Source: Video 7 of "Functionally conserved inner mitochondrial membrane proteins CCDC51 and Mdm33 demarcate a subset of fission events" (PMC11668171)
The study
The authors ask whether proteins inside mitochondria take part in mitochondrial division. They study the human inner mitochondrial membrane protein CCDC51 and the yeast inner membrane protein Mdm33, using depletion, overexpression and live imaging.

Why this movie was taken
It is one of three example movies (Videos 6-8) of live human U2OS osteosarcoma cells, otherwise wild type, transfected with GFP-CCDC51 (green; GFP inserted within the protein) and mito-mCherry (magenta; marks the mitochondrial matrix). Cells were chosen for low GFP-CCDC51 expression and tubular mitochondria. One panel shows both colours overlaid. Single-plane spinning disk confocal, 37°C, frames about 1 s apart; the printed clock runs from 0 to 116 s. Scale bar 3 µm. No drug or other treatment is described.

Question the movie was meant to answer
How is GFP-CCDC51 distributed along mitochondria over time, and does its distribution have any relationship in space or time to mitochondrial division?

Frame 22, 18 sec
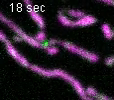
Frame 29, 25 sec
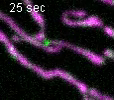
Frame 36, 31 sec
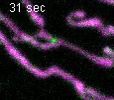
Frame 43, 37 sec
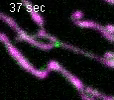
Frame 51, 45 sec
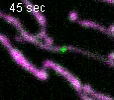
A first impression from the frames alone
Possible partner exchange at the focus: the neighbour switches from the descending to the crossing tubule before separating. Seen: early on, the neighbour appears continuous with the descending tubule. The crossing tubule's free tip then curves up and ends at the focus by about 37 s, the descending arm lets go near 41 s, and crossing tubule, focus and neighbour lie in line at 45 s before parting. Inference: this resembles a fusion or tethering step followed by two releases at one node. The focus may mark a place where both joining and cutting occur, or a sticky end that holds membranes together. Overlap prevents proof of continuity.

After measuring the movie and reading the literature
Mitochondrial tip may swap partners at CCDC51 spot
In one event, a mitochondrion linked to one neighbour at a bright spot of the inner-membrane protein CCDC51 is met by a second neighbour's tip, pulls away from the first, and seconds later parts from the second, which keeps the spot; whether the membranes really fused was not tested.

Fusion itself was not tested here: the movie has one plane, one matrix dye and no photoactivation, and this is one event. What can be said is about shape, tension and timing.

Mitochondria constantly join and divide, often at the same nodes. The source paper presents CCDC51, an inner-membrane protein, as a marker of division and shows Video 7 as one example. The movie contains more. From about 10 s a GFP-CCDC51 spot sits where a descending tubule meets a neighbour's thin neck, while a crossing tubule runs past to a free tip. Between about 22 and 31 s the tip bends onto the neighbour's side and closes a loop. The junction lies 0.3-0.4 um beyond the spot, near the resolution limit, and the two coincide by about 33 s. Between 41 and 45 s the descending arm withdraws from the spot, to about 1.2 um, leaving a thread of crossing tubule, spot and neighbour. At 48 s the thread parts on the neighbour's side. The spot jumps back about 0.35 um and stays on the crossing tip for several seconds.

The crossing tubule stretched and recoiled with the spot, so I infer real attachment. The spot lay level with the descending arm at 28-29 s and ended on the crossing tubule, which would fit joined inner membranes. Several measurements cut the other way. The spot touched the crossing tubule's edge early on. Tip and neighbour already touched in the first frames. The two links cannot be told apart in frames 47-50. Signal between descending arm and crossing tubule never fell to background, so the arm left the spot but may not have been cut free. The brightness test against overlap is weak. Tethering without mixing remains open, and nothing shows CCDC51 causing the joining.

None of four other GFP-CCDC51 movies shows the swap. Videos 6 and 8 are simple divisions. Video 10 shows two releases from a three-body node, at about 35 s with CCDC51 and Drp1 and about 60 s with only Drp1 evident; Video 9 is a branch-point release.

The paper describes only the division. By eye, the panels marked 15 s and 30 s in its Fig. 5B row seem reversed against the movie, which hides the bending step.

Joint fusion-fission nodes are known, as are SLC25A46 foci marking both and paired events. What is left is one candidate partner swap at an inner-membrane spot: a lead worth testing by photoactivating one arm, imaging in depth and counting joins at CCDC51 spots.

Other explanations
(a) Tethering or outer-membrane docking without matrix mixing, about 30%. For: matrix dip at the focus throughout; tethers can transmit pull. Against: the focus seems to change tubule. Not excluded.
(b) Overlap in depth, about 15%. For: single plane, tubes overlapped in frames 1-10. Against: shared stretch and recoil; no additive brightness (weak test).
(c) Crossing tubule already joined to the neighbour at or near the focus, descending arm only overlapping, about 20% (overlaps a and b). For: the spot lay on the crossing tubule's edge at frames 11-20 and ends there; tip and neighbour touch in frames 1-6. Against: the tip later projects freely past the focus, then bends back.
(d) First step is a junction sliding or reshaping, not a cut: the arm stays on the crossing tubule, about 25% (compatible with attachment). For: bulb-to-crossing minimum 36-89, never background. Against: the arm ends in a bulb that recedes from the neighbour.
(e) Display or processing artefact, under 3%.
(f) CCDC51 drives the joining: no evidence; the spot is there 12-15 s earlier.

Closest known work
Nearest opened: PMC9725753 (passages). It states, citing Abrisch 2020, that fission and fusion cycle at the same ER-set nodes where Drp1 and Mfn1 converge. Same: joining and cutting at one place. Differs: outer-membrane and ER machinery, no CCDC51, no three-body swap in the passages read.
PMC10052876 (opened, passages): SLC25A46 foci at tips and branches mark virtually all fusion and fission events. Differs: outer-membrane protein.
PMC3359327 (opened, passages): ordered fusion-then-fission pairs (0.24 of sequential events in HeLa). Differs: no site marker.
PMC10184899 (opened, passages): tracks kiss-and-run and intra-/inter-fragment remodelling. Differs: no focus.
PMC11668171 (opened; source): same movie, final division only.
PMC3486901 (abstract only): tip-to-side events dominate. Abrisch 2020 was not found or opened.
Left as new: one candidate partner swap at an inner-membrane CCDC51 spot.

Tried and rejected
Focus tracking before frame 12 failed. Link minima in the skeleton run were useless because the focus was the minimum for all arms; replaced by lines anchored on bulb and limb, which do detect the visible final break (48 to 3) but do not separate the two links in frames 47-50. Several skeleton junctions are noise spurs. Matrix transfer from brightness was not attempted: thinning and bleaching (99th percentile 222 to 195) confound a single unphotoactivated dye. Videos 1-3 (depletion, no GFP-CCDC51) and yeast Videos 4-5 were not opened.

